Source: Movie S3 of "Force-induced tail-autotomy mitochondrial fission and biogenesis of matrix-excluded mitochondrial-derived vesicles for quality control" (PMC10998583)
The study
The authors use a light-controlled tool to apply pulling force to mitochondria inside living cultured cells, and film how the mitochondria respond. One half of a light-sensitive binding pair (iLID) is anchored on the mitochondrial outer membrane through Omp25; its partner (SspB) is fused to a truncated kinesin motor, KIF5A, that cannot bind its normal cargos. Blue light makes the two halves bind within seconds, bringing motors to the mitochondria; the binding reverses when the light is removed.

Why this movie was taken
It is the brief-stimulation case, to be compared with longer stimulation. A COS-7 cell (monkey kidney line) expresses iLID-tdTomato-Omp25 and KIF5A-GFP-SspB. A single panel shows the mitochondrial label in white (tdTomato, outer membrane); the motor is not shown. Live epifluorescence, 100x objective. The printed clock runs from 0 to 600 s. According to the text, light stimulation starts at 300 s; here it is one 200 ms blue pulse. Scale bar 10 µm.

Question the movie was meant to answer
Does a single short light pulse change the shape, position or number of mitochondria compared with the minutes before it, and what happens to them afterwards?

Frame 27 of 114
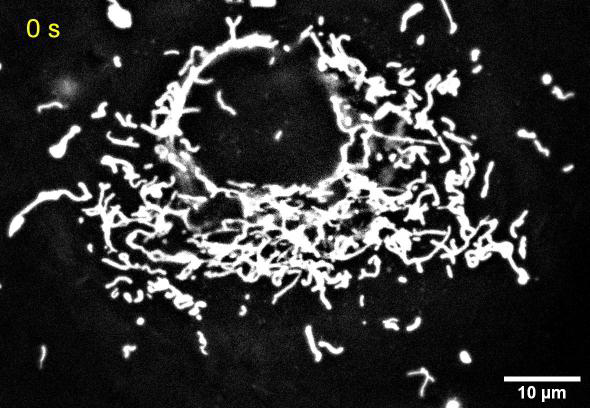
The mitochondria of this COS-7 cell form a network that is continually remodelled by fusion and by Drp1-driven fission. In mammalian cells generally, kinesins carry mitochondria along microtubules toward the periphery, while dynein carries them back, and ER and cytoskeletal contacts hold them in place. The experiment adds an outward pull on demand: blue light should join iLID on the outer membrane to SspB on the truncated KIF5A, so that motors walking on microtubules tug the membrane they are attached to. A single 200 ms pulse asks whether a brief pull, ending as the pair dissociates, is enough to change the network.

At 0 s the motors should be mostly unbound, so this is the resting state, with 300 s of baseline to come. The tdTomato-marked mitochondria crowd around the unlabelled nucleus, most densely along one side, in a mesh too bright and overlapping to tell true junctions from crossings. Farther out they are short rods, dots and a few long tubules, some with swollen ends, so many separate mitochondria exist before any stimulation. One thin, straight tubule extends from the nuclear edge, probably drawn out by the cell's own motors. Only later frames can show which of these mitochondria are moving, dividing or fusing.

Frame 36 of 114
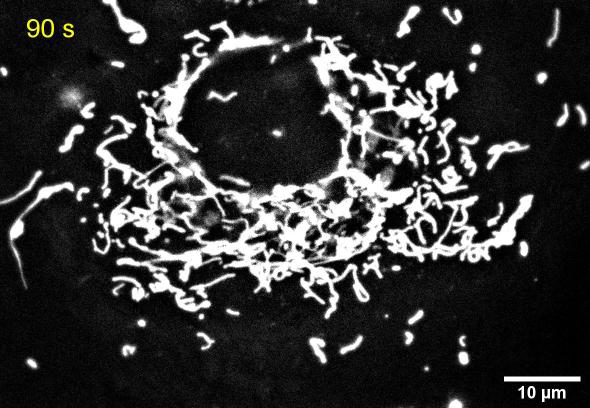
Before any light pulse, this network is already being pulled, divided and rearranged by the cell's own machinery. At the edge of the cell, the long mitochondrion with a swollen end sends out a thin tubule beyond the swelling. It appears between 60 and 80 s and reaches about 8 µm by 90 s, a pace that suits a microtubule motor, probably endogenous kinesin, though leaky iLID binding cannot be excluded.

A nearby short, thick mitochondrion stretches into a long strand by 40 s, and between 80 and 90 s it seems to part into a stationary rod and a piece that continues outward. That is probably fission, perhaps at a stretched, thin stretch of tubule. On the opposite side, rods cross and then move as one branched body, which could be fusion or overlap.

The straight tubule near the nucleus is shorter from 20 s on. The dense perinuclear mesh stays in place, so a light response must exceed this local turnover.

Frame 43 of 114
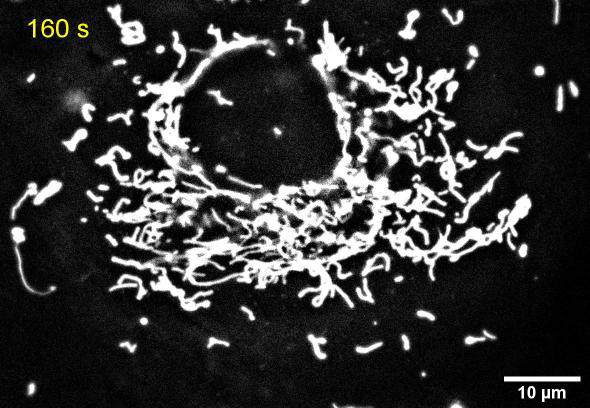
Still without any light pulse, the cell continues to pull mitochondria out into strands, divide some and let others recoil. At the edge of the cell, the long mitochondrion appears to divide on the nuclear side of its swelling: only a thin neck joins the parts at 120 s, and a gap is visible from 130 s. Drp1-driven fission of the thin part is likely, though tension may also have contributed. Its tail stays attached to the swelling and lengthens slowly while its tip curls, probably along a bent microtubule. The strand released by the neighbour's earlier division comes back, touching the nuclear-side half at 150 s, and by 160 s its free end has swung toward the swelling.

On the opposite side, a branched mitochondrion pulls free by 150 s and straightens into an approximately 8 µm strand with a thin tip. Short, looped mitochondria nearby become longer, parallel strands; alignment along microtubules, fusion or both would fit. The crossed rods noted earlier have partly separated by 160 s, favouring overlap or brief fusion.

Another peripheral mitochondrion folds into compact loops, perhaps as tension is released. The perinuclear mass keeps its position while its tubules rearrange.

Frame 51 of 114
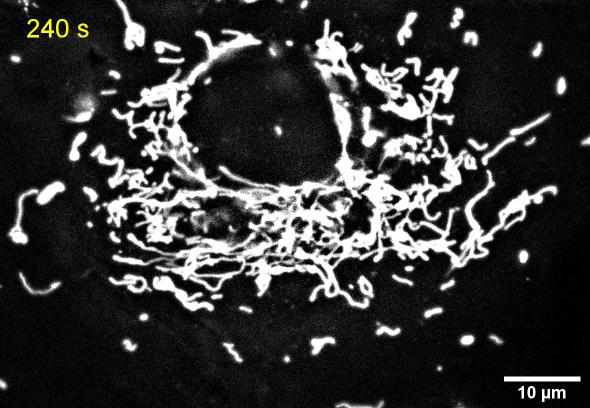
The cell's own motors are still pulling mitochondria out, moving them and letting them recoil, with no light pulse yet. At the cell edge, the swelling loses its tail: by 200 s there is a clear gap, and by 240 s the tail is a distinct curved rod. This is probably fission at the thin junction, perhaps helped by tension. The tail's outer tip also comes away at 210 to 220 s but meets the rest again by 230 s, through fusion or contact. On the swelling's other side, the two divided halves do not rejoin directly. The strand released by the neighbour's earlier division reaches the swelling at 170 s and meets the nuclear-side half by 240 s, so a third mitochondrion now bridges the gap, by fusion or contact.

A rod over or under the nucleus straightens and travels about 10 µm between 170 and 210 s, a motor-like speed, into the dense perinuclear side; it leaves a small dot at its starting place, so it probably divided as it was pulled away. Below that mass, a looped tubule shoots out straight at 210 s and has curled back by 240 s, as if its pull were released. Strands on the opposite side lengthen outward. Pulling, release and division are thus all baseline behaviour.

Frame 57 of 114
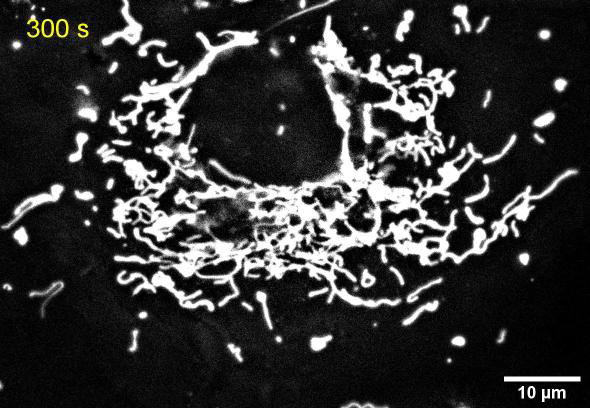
The network reaches 300 s, the nominal pulse time, still driven by its own motors and fission machinery, so nothing here can yet be credited to light.

On the outward flank of the dense mass, a thin strand slides out from a knot of mitochondria between 240 and 250 s. By 260 s it has left the knot and its faint leading end meets a tubule extending the other way. They are apart again by 270 s, and the strand has shortened and thickened. It probably detached under motor pull, touched the tubule and recoiled; brief fusion followed by fission cannot be excluded.

Nearby, a long mitochondrion kinks at 260 s and becomes two rods by 270 s. They stay apart, which favours true division, probably by Drp1, at the bend.

At the opposite cell edge, the bridging strand stays with the nuclear-side half and by 270 s has let go of the swelling, which is left as a separate compact body. The curved rod sends out a thin strand, then folds back into a hairpin. Beside the nucleus, a straight strand of about 10 µm appears; it is first visible at 290 s, so it began before the pulse.

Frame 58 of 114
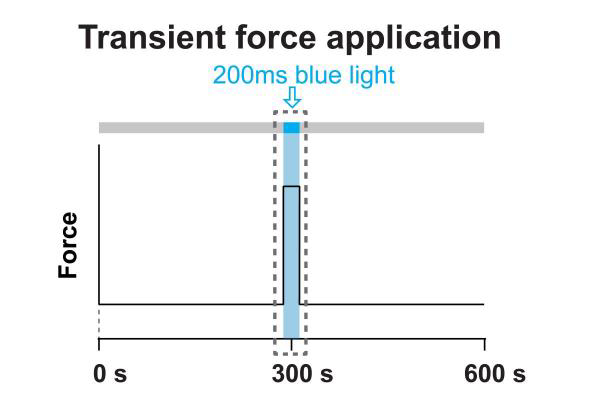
The cell is not visible here: a diagram marks the 200 ms blue pulse at 300 s, so no mitochondrial response can be judged yet. Its force trace, which rises and falls around the pulse, is the intended stimulus, not a measurement.

From other work, blue light makes iLID's LOV2 domain release a helix, exposing a peptide that SspB binds. KIF5A motors should therefore gather on the outer membrane within seconds and walk toward microtubule plus ends, mostly outward. A kinesin covers only about 0.1 to 0.2 µm in 200 ms, so nearly all the pulling must come after the light is off, while iLID stays active. It typically relaxes over tens of seconds, so the pull should fade gradually rather than stop sharply.

Evidence of a response would be many mitochondria stretching or moving outward together soon after 300 s, unlike the scattered, unsynchronised pulls of the baseline.

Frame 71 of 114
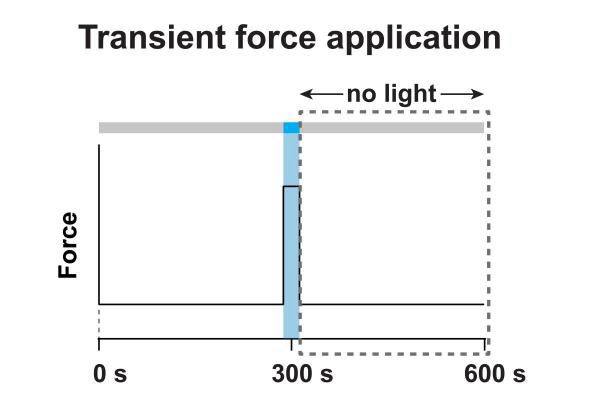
The cell is again hidden, so no mitochondrial response can be judged here. The diagram now marks the remaining period, to 600 s, as dark, and its abrupt fall in force is still a design, not a measurement.

In the dark, LOV2 should refold its helix and hide the SspB-binding peptide, so the KIF5A motors probably leave the outer membrane over tens of seconds, leaving endogenous motors and tethers in control. tdTomato can be imaged with light that LOV2 barely absorbs, so filming need not renew the pull; exciting the motor's GFP would, probably one reason it is not shown.

This period separates possible outcomes. Tubules that were only stretched should recoil as motors detach, whereas divided mitochondria should stay apart until they fuse again. Divisions rising above baseline after the pull has faded would suggest that brief force set off a slower process, such as Drp1 assembly, rather than simply tearing the membrane.

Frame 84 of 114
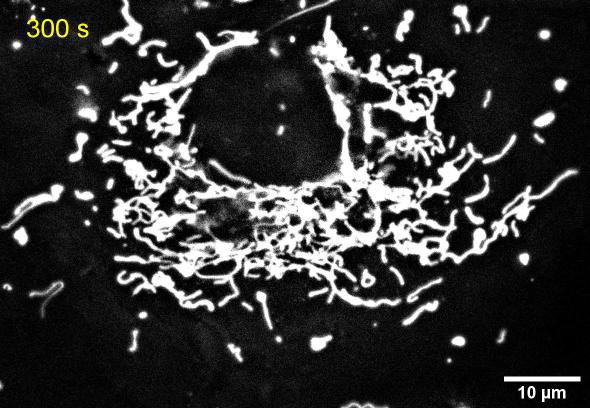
The cell reappears at 300 s, so no biological time has passed since the last baseline image and this is the starting point for judging the pulse. The mitochondria show no collective response. The dense mass still hugs one side of the nucleus, and short rods and dots lie scattered around it, with no general straightening or outward shift. That is expected even if the pulse has just been given, because KIF5A motors need seconds to gather on the outer membrane and walk.

Mitochondrial shape gives a rough guide to tension. Many tubules are curved, looped or folded, including a thin hairpin near the cell edge, so they are probably slack. A few, such as the faint straight strand of about 10 µm beside the nucleus, look drawn out, but that one was present before the pulse. If the motors engage, slack tubules should straighten together over the next tens of seconds.

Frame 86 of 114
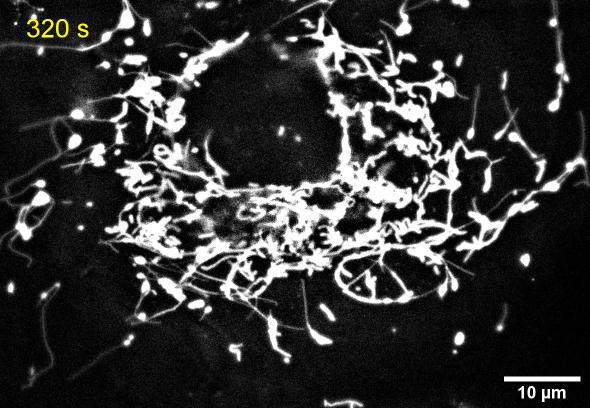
The mitochondria now respond to the pulse together: across the cell, they send out thin tubules while much of their mass stays behind. Threads appear in several places by 310 s and are widespread by 320 s, when their total resolved length is about seven times that at 300 s, well beyond the scattered baseline pulls. The hairpin near the cell edge extends a faint thread about 9 µm in the first 10 s, roughly kinesin speed. Most of this pulling occurs after the light is off, as expected if iLID keeps KIF5A bound for tens of seconds.

Many mitochondria become compact bodies with thin tails, probably because motors pull on small patches of membrane while tethers and drag hold the bulk. tdTomato marks only the outer membrane, so whether the inner membrane follows is unknown. Near the opposite edge, round mitochondria that were separate at 300 s become strung together by threads, through overlap along a shared microtubule, contact or fusion. Most threads run outward, but one compact mitochondrion extends inward, probably along a differently oriented microtubule. Below the dense mass, an arched tubule gains radial spokes. The perinuclear mass rearranges but remains in place. Beads and thin necks now make breakage possible, but overlap and faint links prevent counting divisions.

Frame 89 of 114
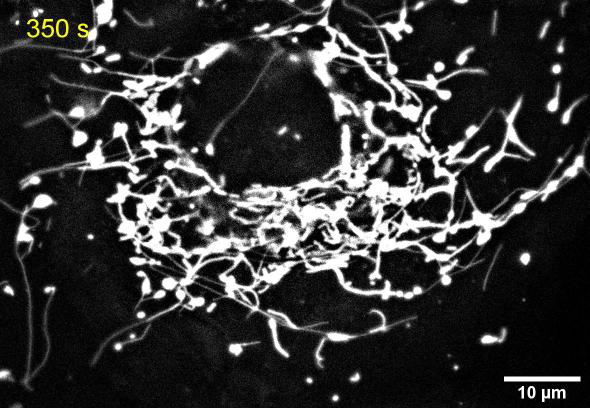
The pull is still acting long after the flash: thin threads reach about ten times their pre-pulse total length at 340 s and only begin to decline by 350 s, so some tubules lengthen while others already slacken. At one cell edge, the hairpin's thread peaks at about 17 µm at 330 s and then shortens slightly. The compact body beside it, left over from the old swelling, sends out a second thread that reaches about 18 µm by 340 to 350 s. The rod at the nuclear edge comes free and draws out a thread of about 15 µm over or under the nucleus by 340 s. Elsewhere, a branched mitochondrion has pulled its fine threads back into three thicker arms by 350 s, as expected if KIF5A is starting to detach.

Division is still hard to establish. The beaded chain near the opposite edge comes apart from 340 s, but its main bodies were already separate at 300 s, so this is largely the loss of temporary links. On the outward flank of the dense mass, a short two-lobed rod separates into two dots by 330 s, better evidence for division, though faint threads still run beside them. Below the mass, the arched tubule loses its spokes and its end forms pearls. Tension can cause such pearling, and the narrow necks may then favour Drp1 assembly, though Drp1 is not imaged and direct tearing is possible.

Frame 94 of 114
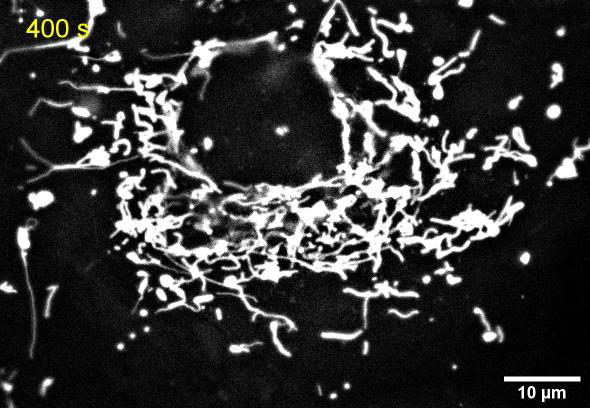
The pull is now being released: across the cell, thin threads shorten and thicken, falling to about half their peak total length by 370 to 380 s, and tubules beside the nucleus fold into zigzags, as slack tubules should once KIF5A leaves the outer membrane. The timing fits iLID's expected dark reversal. Pearls on the arched tubule below the dense mass largely smooth out, though the outermost appears left as a separate dot, so the pearling was probably tension-driven and mostly did not lead to fission.

Recoil also exposes breaks. Between 360 and 370 s the long thread over or under the nucleus disappears; its rod stays behind and a short, crumpled fragment appears nearby, probably the recoiled thread. In the same interval the hairpin's thread loses its outer end, and by 380 s the hairpin has recoiled into a short folded rod. On the flank of the dense mass, faintly linked beads become a row of separate dots by 370 s. Between 380 and 390 s, the long strand reaching the cell edge parts, leaving a compact outer piece and a folded inner one; a tubule below the mass also splits. These gaps persist at 400 s. Residual tension or Drp1 could be responsible.

Release is uneven: the compact body beside the hairpin keeps a thread of about 14 µm, perhaps held by tethers or endogenous motors.

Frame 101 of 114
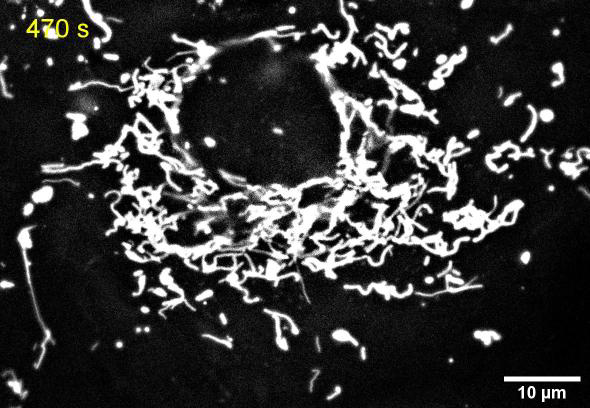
The network is settling back toward its baseline state, but not all the way: most thin threads have shortened into thicker, curled tubules and the remaining pulls are scattered, yet thread length levels off at about a quarter of its peak, roughly two and a half times its pre-pulse level. KIF5A has probably largely left the outer membrane, leaving endogenous motors and tethers in control.

Beside the nucleus, a branched mitochondrion shows the recoil. Its forked outer threads shorten from 400 s and collapse into one thick arm by 430 s, while its compact body meets the perinuclear tubules, through fusion or contact. A thin strand beneath it is left as a separate, curled piece by 450 s.

Nearby, a thread is linked to a compact mitochondrion until 410 s, then parts by 420 s and travels outward as a rod. This late separation suits Drp1-driven fission, or loss of a contact, at least as well as direct tearing. Below the dense mass, another mitochondrion still stretches outward at 450 to 470 s, probably through endogenous motors. At the cell edge, the recoiled hairpin straightens by 420 s and slides outward as a rod beside the compact body's long thread. At 470 s the thread kinks where the rod meets it, through fusion or contact.

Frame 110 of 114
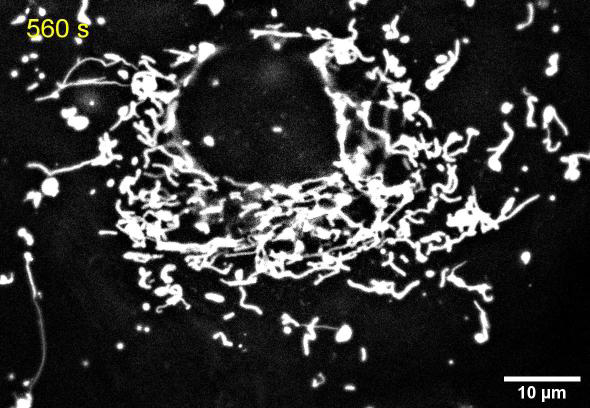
Scattered pulling and remodelling continue, probably mainly by endogenous motors since iLID should have released KIF5A minutes ago. Thin threads nevertheless remain more abundant than before the pulse, so residual motor binding or a lasting change in the network is possible. Beside the nucleus, a mitochondrion draws out a strand of about 11 µm by 510 s, slackens by 530 s and stretches again by 550 s, while a second thread arches out and meets it. The two then form a loop, through fusion or by crossing on converging microtubules.

Nearby, a hairpin-like strand unfolds and straightens until, between 510 and 520 s, its outer tip parts as a short rod that moves on outward. This is probably fission at the bend and resembles baseline divisions, so it cannot be credited to the pulse.

At the cell edge, the compact body's long thread straightens again and lengthens to about 17 to 18 µm, while the rod that met it is carried to its outer end by 490 s. At 540 s a gap opens between thread and body and stays open, probably fission that frees the tail. Below the dense mass, a thin bridge now links two mitochondria, through fusion or contact. The perinuclear mass remains in place.

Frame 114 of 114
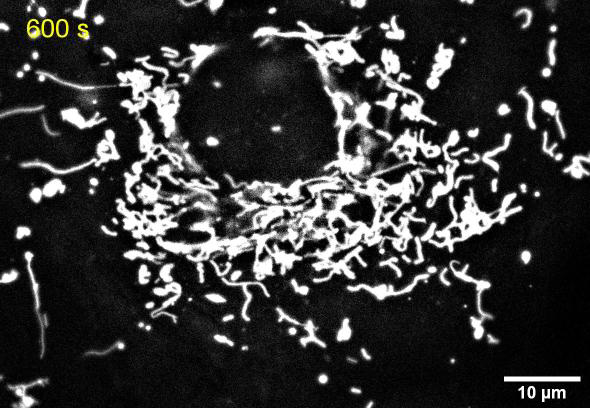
The cell ends the movie with its network still being pulled and divided locally. Beside the nucleus, the arched thread comes free by 570 s and slides outward past the straight strand at roughly 0.4 to 0.5 µm/s, a kinesin-like speed. The straight strand stays behind, so the earlier loop was probably crossing or brief contact rather than stable fusion. At 590 s the moving thread appears linked to a compact mitochondrion; by 600 s they are apart, with a short curved piece between them, through fission or lost contact.

The long tail shed at the cell edge recoils from about 18 to 12 µm between 580 and 590 s, as if its far hold were released, then lengthens slightly. Below the dense mass, the thin bridge disappears by 590 s.

The single pulse therefore caused a widespread, mostly reversible stretch with smaller lasting changes. Mitochondria in the field lie on average about 0.8 µm farther from the nucleus than before the pulse, although the dense mass itself remains. Separately resolved pieces number about 80 to 90, against a steady 66 or so in baseline. That supports added division, but mitochondria pulled out of the unresolved perinuclear mesh could account for part of the rise.

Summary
COS-7 mitochondria are pulled along microtubules by motors, held by tethers and remodelled by fission and fusion. From 0 to 300 s, without light, scattered mitochondria already sent out threads, recoiled, met and sometimes divided. Endogenous kinesin and Drp1 are the likely agents; in other COS-7 work, KIF5B draws out similar thin tubules (PMC7478960). The number of separately resolved mitochondria stayed steady, so division and fusion were roughly balanced.

The 200 ms pulse at 300 s should expose iLID's SspB-binding peptide and bring KIF5A to the outer membrane. By 310 to 320 s, mitochondria across the cell extended thin threads together while much of their mass stayed behind. Total thread length peaked at about 340 s, at roughly ten times its pre-pulse value, so the pull outlasted the light, as expected if bound motors keep walking until iLID relaxes in the dark.

Threads then shortened, thickened or folded, halving in total length by 370 to 380 s, which fits motor release, and breaks appeared. From about 450 s pulling was scattered, but threads levelled off at about two and a half times their baseline length and stayed there to 600 s. The dense perinuclear mass rearranged but never moved away.

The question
Yes for shape; position and number show smaller, lasting changes. Shape: compare 300 s with 320 to 350 s, when threads are far more widespread than in baseline, then 400 to 470 s, when most have recoiled. Position: individual pieces move outward, and the labelled mitochondria in the field stay on average about 0.8 µm farther from the nucleus, a modest shift. Number: separately resolved pieces rise from about 66 to about 82, mostly by 380 s, and stay high. Persistent breaks at 360 to 390 s support some added division, but pieces drawn out of the unresolved perinuclear mesh, overlap and lost contacts also affect the count. In the study's other movies, pieces roughly double in the lit half of a cell but change little in its dark half (S2), and keep increasing during sustained light (S4). That ties the response to light; without a motor-dead control, motor force as the cause remains an inference.

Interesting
First, several stretched mitochondria became compact bodies with thin tails (320 to 340 s), and some later lost the tail: over or under the nucleus at 360 to 370 s, and at the cell edge at 540 s. Baseline mitochondria did the same by 200 s, so the pulse may amplify a normal route of division. I am confident of the shapes but not the cause. Imaging matrix and inner-membrane markers with the motor would show what enters the tails and where force acts.

Second, the arched tubule below the dense mass pearled by 350 s and largely smoothed by 400 s, while linked beads on its outward flank became a row of lasting dots. Tension may therefore pearl a mitochondrion without committing it to fission. I am moderately sure; focus and overlap could mislead. Imaging Drp1 and the matrix at higher resolution, with and without Drp1, would test whether recruitment decides which necks divide.

Third, several breaks appeared at 360 to 420 s, as neighbouring threads slackened. Brief force may start a slower fission process; in other work, mechanical force recruits the fission machinery to mitochondria (PMC5679753). Residual tension, lost contacts or baseline division also fit, so my confidence is low. Timing breaks against motor and Drp1 signals over many cells, with motor-dead controls, would separate these.

